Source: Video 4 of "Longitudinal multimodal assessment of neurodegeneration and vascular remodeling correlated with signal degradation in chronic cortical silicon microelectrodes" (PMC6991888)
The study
The authors implant a single-shank, 16-channel electrode at a shallow angle (20-30 degrees) into motor/somatosensory cortex of adult male Thy1-YFP mice under a glass cranial window. They image the same tissue repeatedly for months and record electrical signals; other mice get a window only.

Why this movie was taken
It merges the two imaging methods over time in one animal, apparently electrode-implanted mouse G8. Red: capillaries by label-free OCT angiography, whose contrast comes from moving blood, so missing red need not mean missing vessels. Green: YFP in layer V pyramidal neurons and their processes, by two-photon microscopy. Green covers only a smaller montage (nominally 776 x 776 µm) laid over the wider red field. These are false-color, face-on views; exact projection depths are not stated for this movie. Labels give weeks post-implantation (wpi), 1 to 82; the bar runs 0-574 days (dpi). The protocol was weekly for 6 months, then monthly, so frames are probably unevenly spaced. Scale bar 200 µm. The electrode is not labelled.

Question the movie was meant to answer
Do capillary flow signal and labelled neurons change over the implantation period, and if so where and when?

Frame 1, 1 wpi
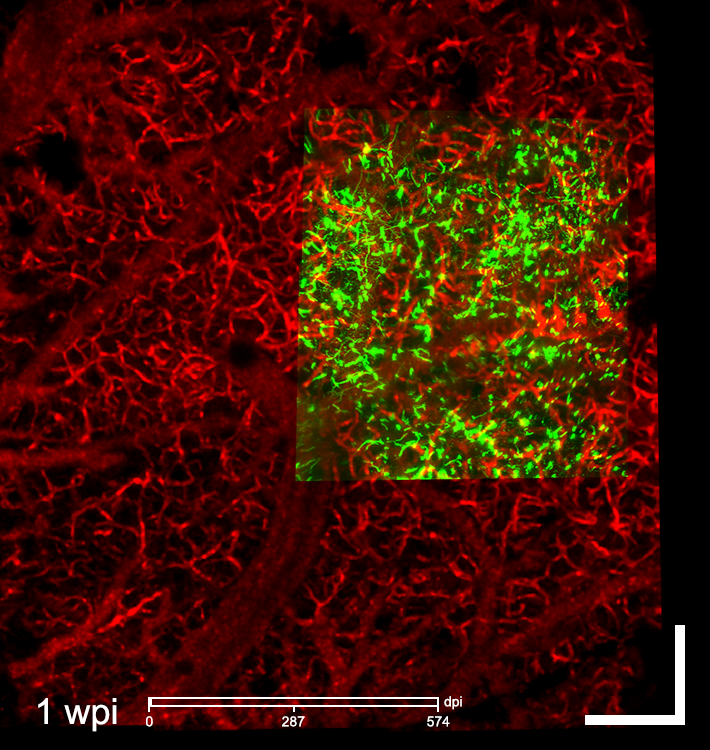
Cortex in the first week after implantation still carries blood through a dense capillary mesh, interwoven with the processes of layer V pyramidal neurons. Those neurons send apical dendrites toward the surface, where they branch and collect synaptic input. They store little energy, so they depend on nearby capillaries for oxygen and glucose. In other mice, inserting a shank displaced tissue, ruptured an arteriole or cut off flow locally [PMC7011942]. The movie asks whether flow and neurons then hold, decline or recover over 82 weeks.

Moving blood outlines branching capillary loops across most of the field, including beneath the neuronal montage and close to both sides of the device. The device shows as a short row of bright reflections, probably its contacts, ending in a dark notch where it shadows the tissue. Broad, diffuse bands mark larger vessels, probably at the surface. Several patches lack flow signal, which could mean stalled or lost capillaries, or shadowing by overlying vessels or bone.

YFP fills many short segments and bright points, probably dendrites crossing the imaged depth obliquely rather than broken ones. They are dense but patchy, and sparse where the large curved vessel meets the montage, which may be optical shadowing. With no pre-implant image, early injury cannot be judged; this frame is an early post-implant baseline.

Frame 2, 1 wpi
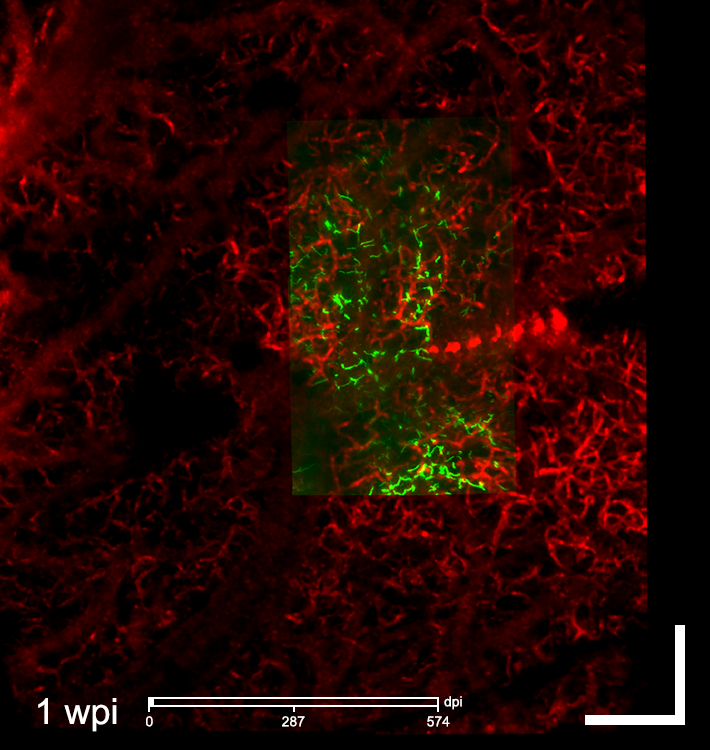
The cortex now shows an acute disturbance, with flow signal falling unevenly only a few days after the first view. Capillaries that were continuous loops become faint fragments across the side away from the shank, and a patch about 200 µm wide beside the large curved vessel loses its mesh. Flow may have stalled through vessel injury, compression or swelling; in other mice, squeezing one large vessel during insertion cut flow under the whole window [PMC7011942]. Overlying blood or a shifted imaging depth could also hide it. Capillaries on the opposite side, including those next to the shank, still carry a strong signal, so the loss is regional and is not centred on the device.

The row of evenly spaced reflections, probably the contacts rather than blood, stands out more clearly than before, as does the shadow behind it.

YFP processes in the shared montage area are sparser and dimmer. The middle of the montage falls to about half its earlier brightness, while the tissue beside the shank's inner end loses much less and a cluster below it persists. Dendrites cut by the shank should be missing mainly along its track, so poorer optical access is likelier than widespread neuronal loss; some local injury remains possible.

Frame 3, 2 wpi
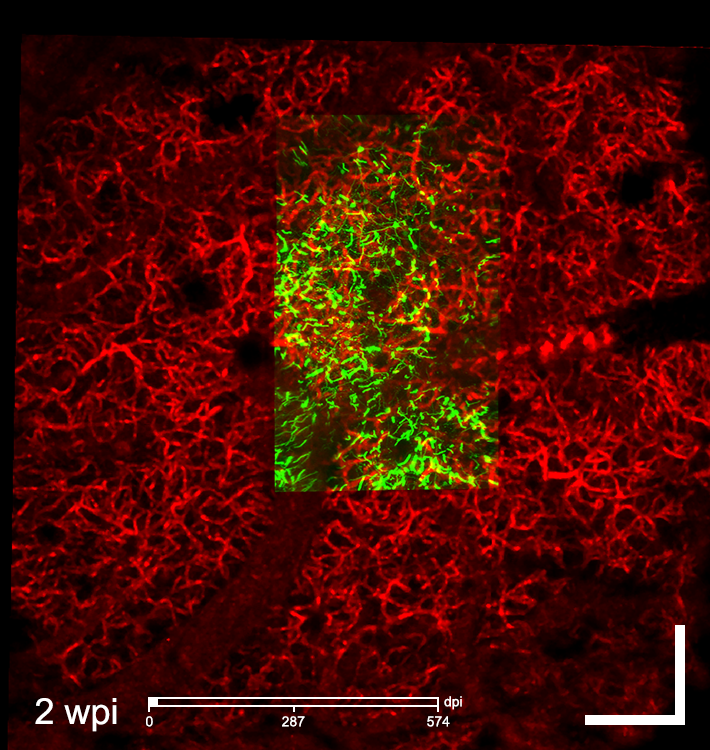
The cortex is recovering from its early disturbance: by the second week, moving blood again outlines a nearly continuous capillary mesh, even on the side away from the shank where only fragments showed before. The roughly 200 µm patch beside the large vessel has refilled with branching loops. Building that much new network in a week is unlikely, so existing capillaries probably regained flow or became visible as swelling or surface blood cleared. The loops in the patch cannot be matched one by one to those of the first view, however, and the broad surface vessels have faded from the picture, so the imaged depth has probably changed too. The refilling argues against the permanent capillary loss the first week's gaps might have suggested.

YFP-filled processes are also much denser and brighter, more than doubling their signal in the middle of the montage. Layer V neurons could hardly regrow so many dendrites this fast, so most were probably present but hidden.

Along the shank, capillaries remain sparse beside the contacts. Local injury could explain this, but so could the device's own shadow, which darkens the tissue farther along its track. Neurons there cannot be judged, because the montage now ends near the device's inner end and leaves most contacts uncovered.

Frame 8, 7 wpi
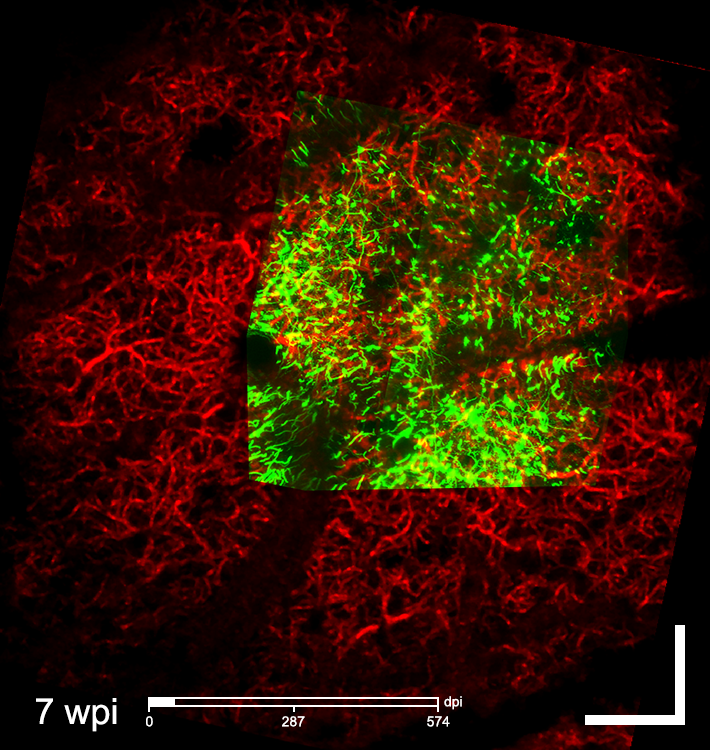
The cortex around the shank has stabilised rather than degenerated: capillaries still carry blood close to both sides of the device, and layer V neurons keep YFP-filled processes beside it. The montage covers the shank again from 4 wpi, as it did in the first view, so much of the apparent neuronal gain is regained coverage. Within that region, though, scattered points at 4 wpi give way to more numerous, brighter processes by 5 wpi that remain through 7 wpi, including a curved row beside the contacts. Adult dendrites rarely regrow this fast, so tissue clearing or a changed imaging depth probably exposed survivors.

The device itself is not still. Its contacts and the edge of its shadow shift sideways by roughly 25-40 µm between 2 and 7 wpi, while a dark spot where capillaries converge on the large curved vessel stays put.

A second round dark spot, about 70 µm wide, travels some 150 µm toward the shank over the same weeks. Capillaries reappear in its wake and YFP neurites show through it, so it is probably the shadow of something above the cortex, not a patch losing flow. Flow signal fades mainly toward the field margins, which could reflect window tilt or poorer optical access rather than capillary loss.

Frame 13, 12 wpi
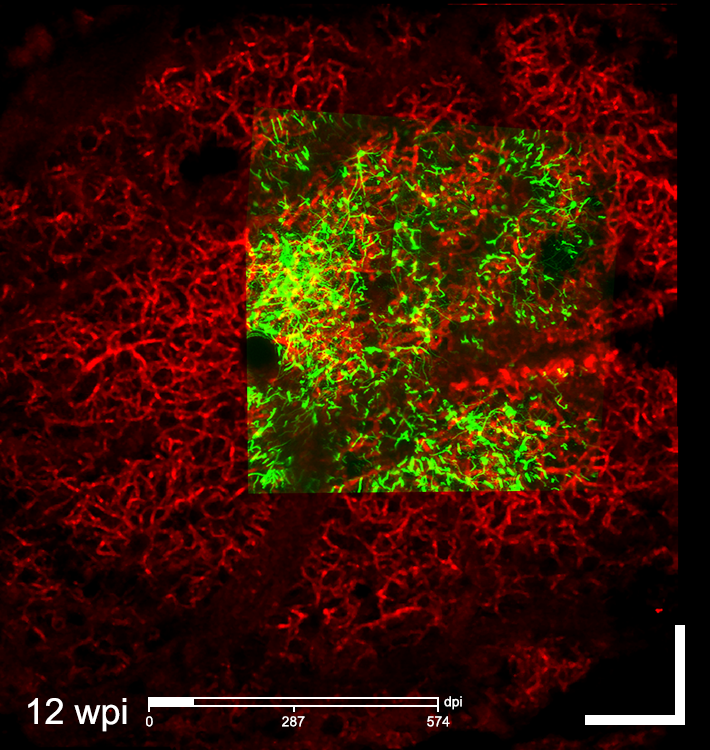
Layer V neurites beside the shank fade from view while the capillary network largely holds. The curved row along the contacts is bright at 8 wpi, dims to a small group near the device's outer end by 11 wpi, and is reduced to fragments by 12 wpi, about a third of its 7 wpi brightness. A hooked neurite next to it keeps its shape and place throughout, so not everything beside the device is retracting. On the side below the shank, the dense YFP cluster looks thinner from 9 wpi, but its thick branches stay where they were. Part of that change is brightness, since neighbouring montage tiles differed at 7 and 8 wpi. Neurites far from the device stay dense, so YFP has not faded everywhere.

Slow local dendrite retraction, perhaps driven by chronic glial reaction or strain around the stiff device, could explain the fading row. A small change in imaging depth or tilt could too, and fits the unchanged branches better. The contacts' own OCT reflections cannot hide YFP, which is recorded separately.

Capillaries still carry blood near the shank, arguing against widespread flow failure as the cause. The round shadow continues toward the device, another 80 µm or so, and capillaries again show where it has passed.

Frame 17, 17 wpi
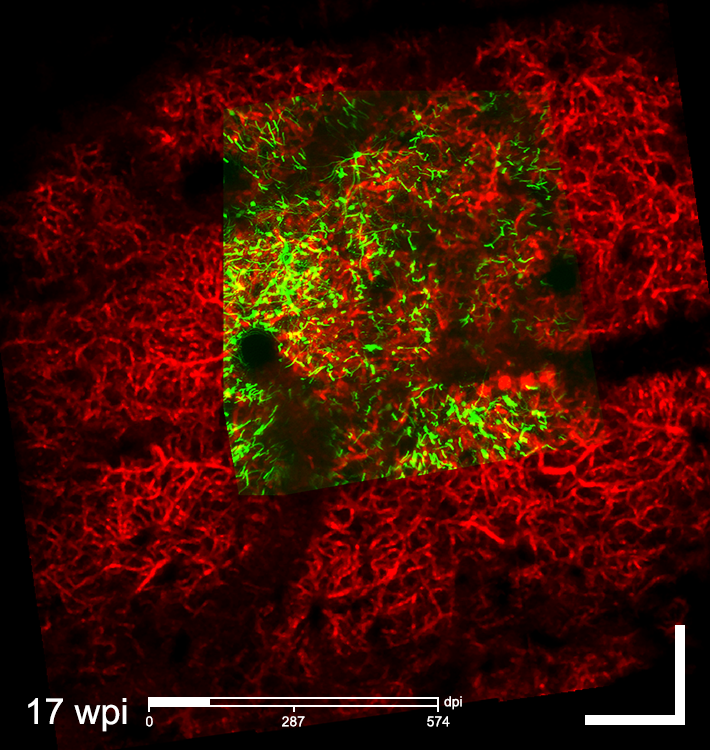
Capillary flow near the device holds up or strengthens, while layer V neurons show less YFP by 17 wpi. Moving blood traces a fuller mesh along both sides of the shank and across much of the surrounding cortex. Much of this gain is probably better OCT signal rather than new vessels. The flow-free wedge along the device's outer track persists with capillaries at its borders, which fits the shank's shadow better than spreading capillary loss.

YFP strengthens at 13 wpi, then falls most clearly between 15 and 17 wpi. Processes above the shank drop to about half their brightness and those farther away dim too, though a branching neuron there remains recognisable. Such a broad drop suggests weaker two-photon signal or a changed depth; the greater loss above the shank could include dendrite retraction. Stalled flow is an unlikely cause.

The curved neurites beside the contacts partly reappear at 13 wpi, so their disappearance at 12 wpi was not simply retraction; by 17 wpi the same shapes are faint outlines. At 14 wpi the contact reflections vanish and the fine capillary pattern matches neither neighbouring session well, then both return at 15 wpi. OCT probably sampled another depth for that one session, rather than capillaries being rebuilt.

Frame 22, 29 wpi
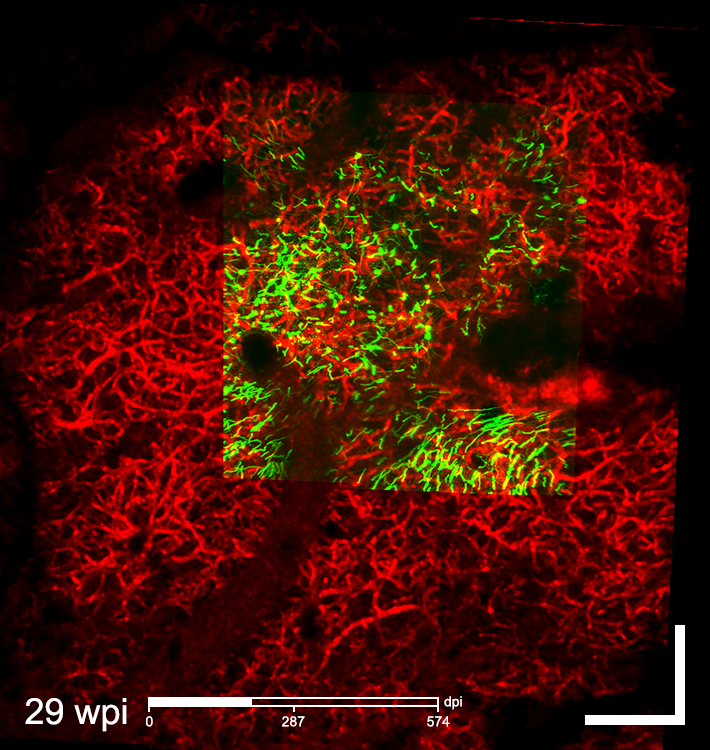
The cortex stays broadly stable through 25 wpi, then changes locally beside the shank by 29 wpi. Capillaries and YFP-filled processes both disappear from a patch roughly 200 µm across, just above the contacts, where a thin mesh and fine neurites had persisted. Across the shank, layer V processes that were short, tangled segments, typically 20-25 µm long, become nearly parallel and about 40 µm long. Neurites in the middle of the montage keep exactly the same pattern, so the whole imaging plane did not move. Dendrites cannot plausibly regrow so uniformly in four weeks; more likely the tissue beside the device shifted or was compressed, tilting ascending dendrites into the imaging plane.

The device is a plausible cause, because its contacts have crept toward those dendrites, by roughly 15-20 µm from 17 to 25 wpi alone. Swelling, new tissue or blood around the shank could also contribute. The travelling round shadow now borders the dark patch, so overlying material may hide part of it; real loss of flow and neurites remains possible. Capillaries farther away still carry blood in dense loops, so the disturbance is not cortex-wide.

Before this, neurites above the shank brightened again by 21 wpi, weakening the earlier suggestion that they had retracted at 17 wpi.

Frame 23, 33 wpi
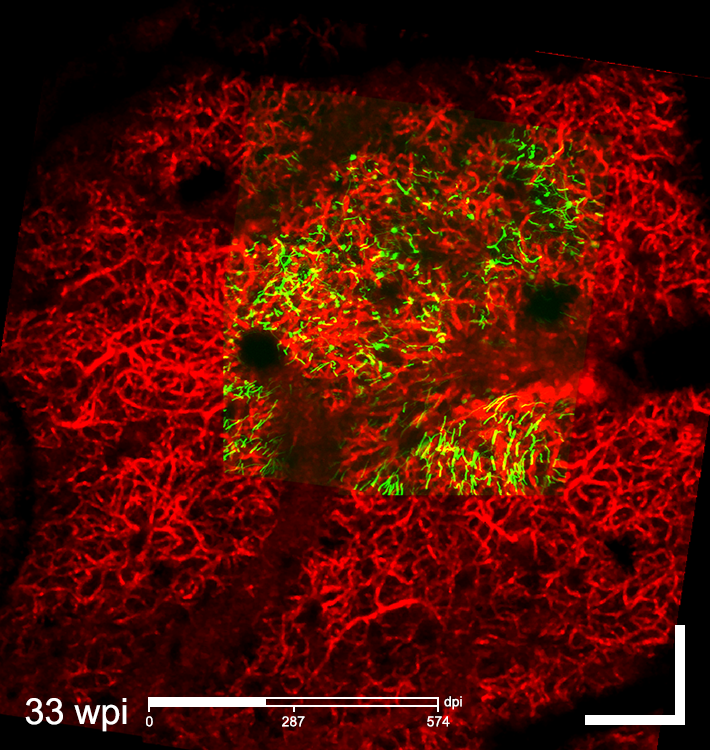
The disturbance beside the shank is partly reversing, more clearly for blood flow than for neurons. Between 29 and 33 wpi, the roughly 200 µm dark patch above the contacts fills with OCT signal. Its upper margin regains capillary loops, and the flow-free wedge farther out narrows. The patch's centre stays diffuse, so this could be signal from overlying blood rather than restored capillary flow. Because flow signal strengthens across the cortex, better OCT sensitivity probably contributes. The return of vessels at the edges nevertheless argues against permanent loss of the whole patch.

Tissue is being displaced here. Neurites at the patch's inner edge move about 20 µm along the shank toward its outer end, while those in the middle of the montage stay in place. Layer V processes do not clearly return within the patch. Just above it, the round shadow, about 70 µm wide, creeps a further 20 µm and covers the faint neurites beneath.

Across the shank, the long, parallel dendrites persist, though steeper and somewhat sparser near the contacts. Their persistence suggests a lasting tissue tilt or displacement rather than a brief distortion. Neurites also fade at the montage's far upper corner while capillaries there keep flowing, perhaps from weaker two-photon access.

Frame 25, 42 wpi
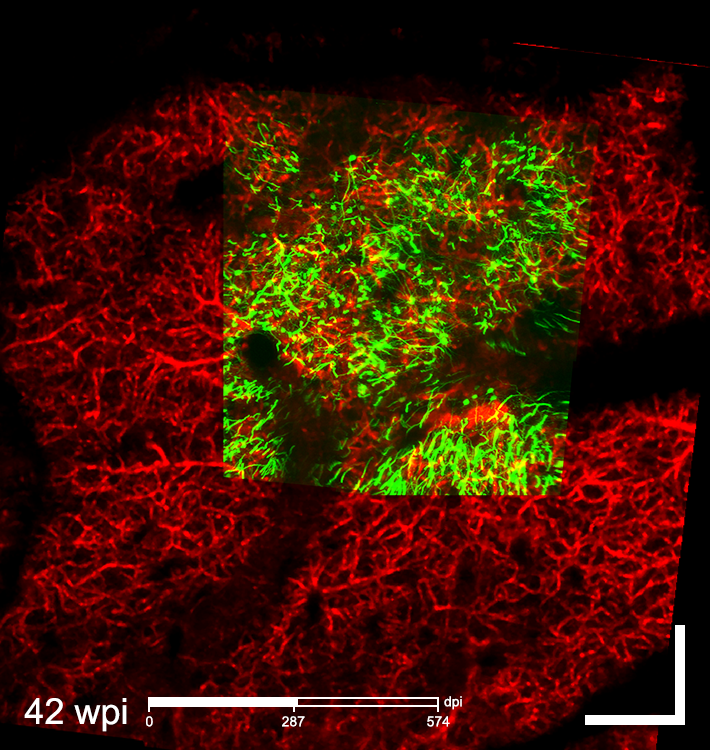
Layer V neurons still have processes in places where they had seemed lost. YFP strengthens moderately by 37 wpi and sharply by 42 wpi across the whole montage, while recognisable branches keep their positions. Adult neurons would not sprout so uniformly, so better two-photon signal or a slightly different depth probably reveals existing dendrites, though higher YFP expression could contribute. By 37 wpi a cell body with radiating processes comes into view near the centre, and two more across the shank; mature cortex does not add such neurons, so they were there before.

Faint parallel neurites show through the round shadow above the shank by 37 wpi and are distinct by 42, as do those at the far upper corner. Across the shank, long, tilted dendrites persist, supporting lasting displacement.

Flow signal moves the opposite way near the device. The outer wedge darkens again by 37 wpi and is black at 42 wpi, reaching farther toward the shank's tip as the outer contacts disappear into it. The 33 wpi filling was therefore not lasting. A device lying shallower in the tissue would extend its shadow this way, but true flow loss beside it is also possible. The wedge's lower edge has moved another 20-25 µm since 37 wpi. Away from the shank, a gap about 60 µm wide regains capillary loops by 37 wpi, so it was a temporary stall or masking.

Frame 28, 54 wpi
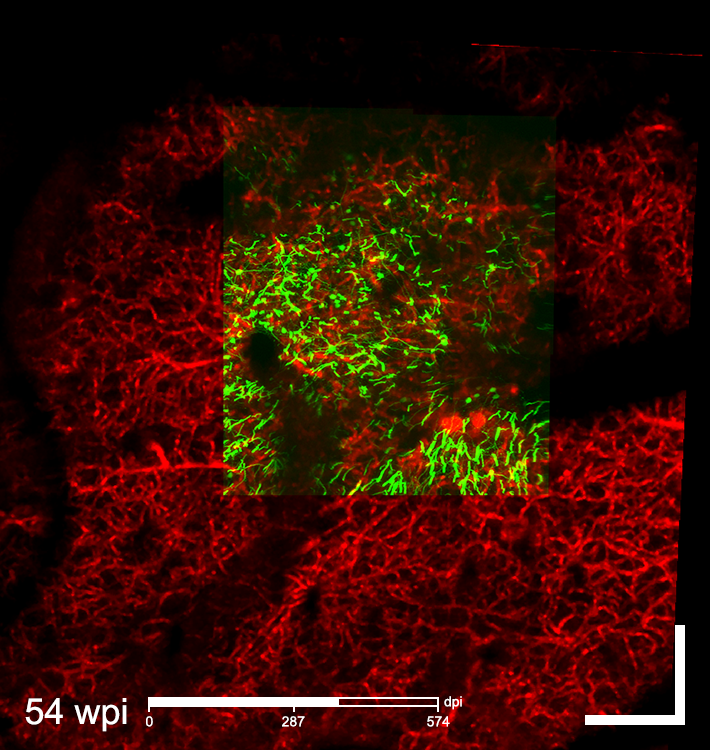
Layer V neurons show fewer YFP-filled processes overall by 54 wpi, but the swings along the way argue against steady degeneration. YFP drops sharply by 46 wpi, partly rebounds by 50, then fades again. Recognisable branches reappear in place, including a branching neuron above the shank and fine neurites bordering the dark track, so those cells survived. Dendrites would not retract and regrow so exactly; changing two-photon access is likelier.

A lasting loss is now advancing from the upper margin. The edges of both the capillary mesh and the YFP-filled tissue retreat by about 100 µm between 42 and 54 wpi, while the central cluster and the tilted dendrites across the shank persist. Thickening meninges or regrowing bone, common under long-term windows, could block both signals, though some local dendrite loss remains possible.

Behind that edge, capillaries still carry blood where YFP fades above the shank, so flow failure is an unlikely cause there. A spot about 100 µm wide loses flow signal at 46 wpi but keeps faint neurites, then refills by 50, fitting a temporary stall or masking. The black wedge persists and only two contacts still reflect near the tip, which fits a device whose outer part lies above the imaged depth.

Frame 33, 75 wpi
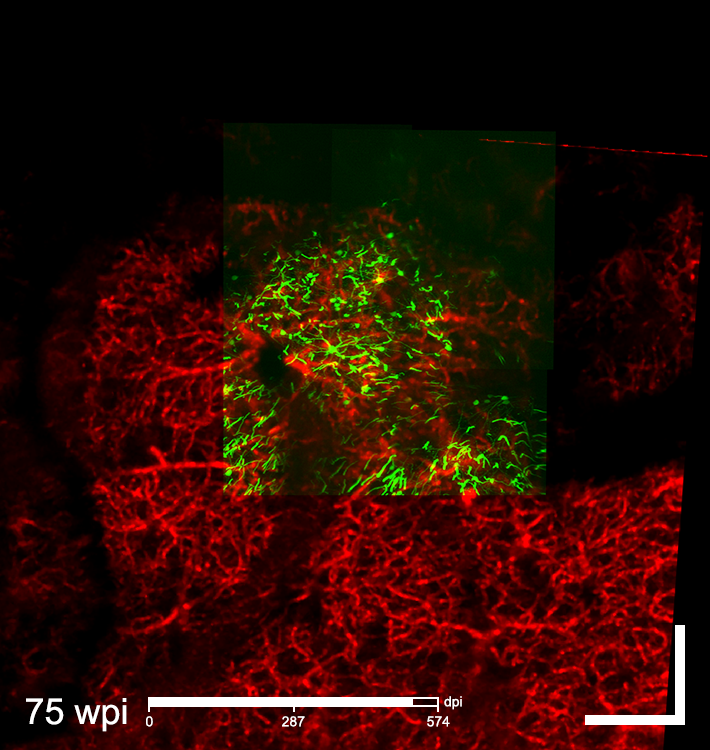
Layer V neurites and capillary flow now vanish together along the upper cortex and beside the device. The loss creeps inward from the margin through 70 wpi, then advances sharply by 75 above the shank. YFP processes on that far side of the montage disappear and the capillary mesh above the wedge shrinks to fragments. Bone or thickened meninges spreading in from the window edge would block both methods and is the likeliest cause, though real tissue loss cannot be excluded.

The black wedge's lower edge moves about 50 µm between 54 and 70 wpi, then another 80 µm or so by 75, as if the device or its shadow were still advancing. The last jump is uncertain: the fine capillary pattern fails to match the previous session across the whole field, so OCT probably sampled another depth, whereas the central YFP pattern is unchanged. Away from the wedge, blood still flows through dense loops. Two YFP-filled cell bodies remain visible in the zone without flow signal, so that zone is not simply dead.

Next to the shank, the long parallel dendrites thin by 66 wpi and look shorter and more curved by 75, while a bundle nearer the device's tip stays aligned. The tilt may be changing locally. A central branching neuron stays distinct, arguing against general neuronal loss.

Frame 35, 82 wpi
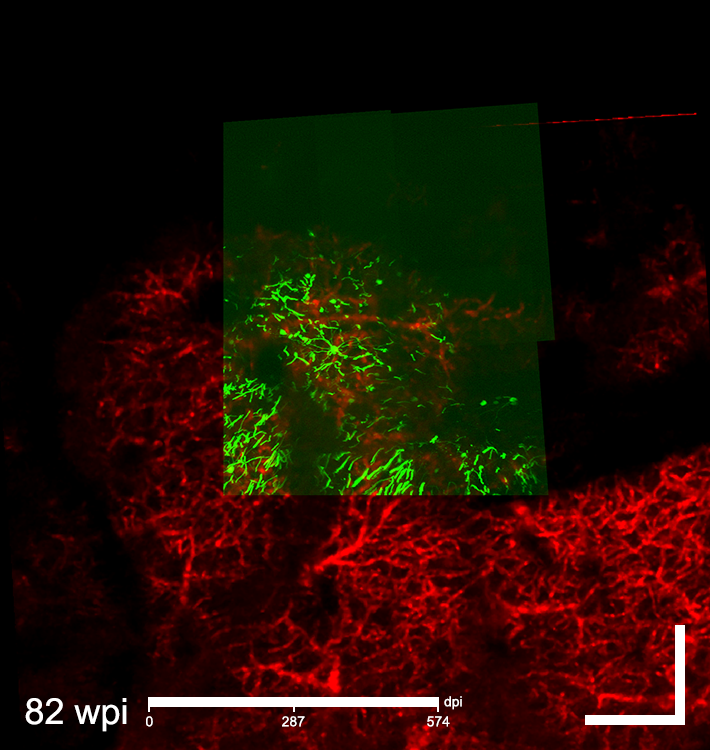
Layer V neurons and capillaries survive in the centre of the field at 82 wpi, while signal from both keeps disappearing toward the upper margin. The retreat is not steady: fragments of the upper capillary mesh reappear at 78 wpi, then fade by 82 as the edge of the YFP-filled tissue moves in by about another 80 µm. That brief return shows some vessels there still carried blood, supporting spreading bone or thickened meninges over simple tissue death, although the OCT depth also varies between these sessions. A central neuron keeps its radiating processes throughout, though neurites around it thin.

Beside the wedge's inner end, several intensely bright patches, each about 60-80 µm and together spanning some 200 µm, appear at 78 wpi and are gone by 82. They lie along the device's line, like earlier contact reflections, so the shank is a likelier source than a burst of flow; surface vessels remain possible.

Next to the shank, dendrites are now short, curved and partly beaded, about 20 µm per visible segment, no longer than before the tissue shifted. Local degeneration, a further change of tilt or weak signal could explain this. Only the bundle nearer the tip stays long and parallel. The two cell bodies in the zone without flow signal still hold YFP. Farther away, dense capillary loops still carry blood.

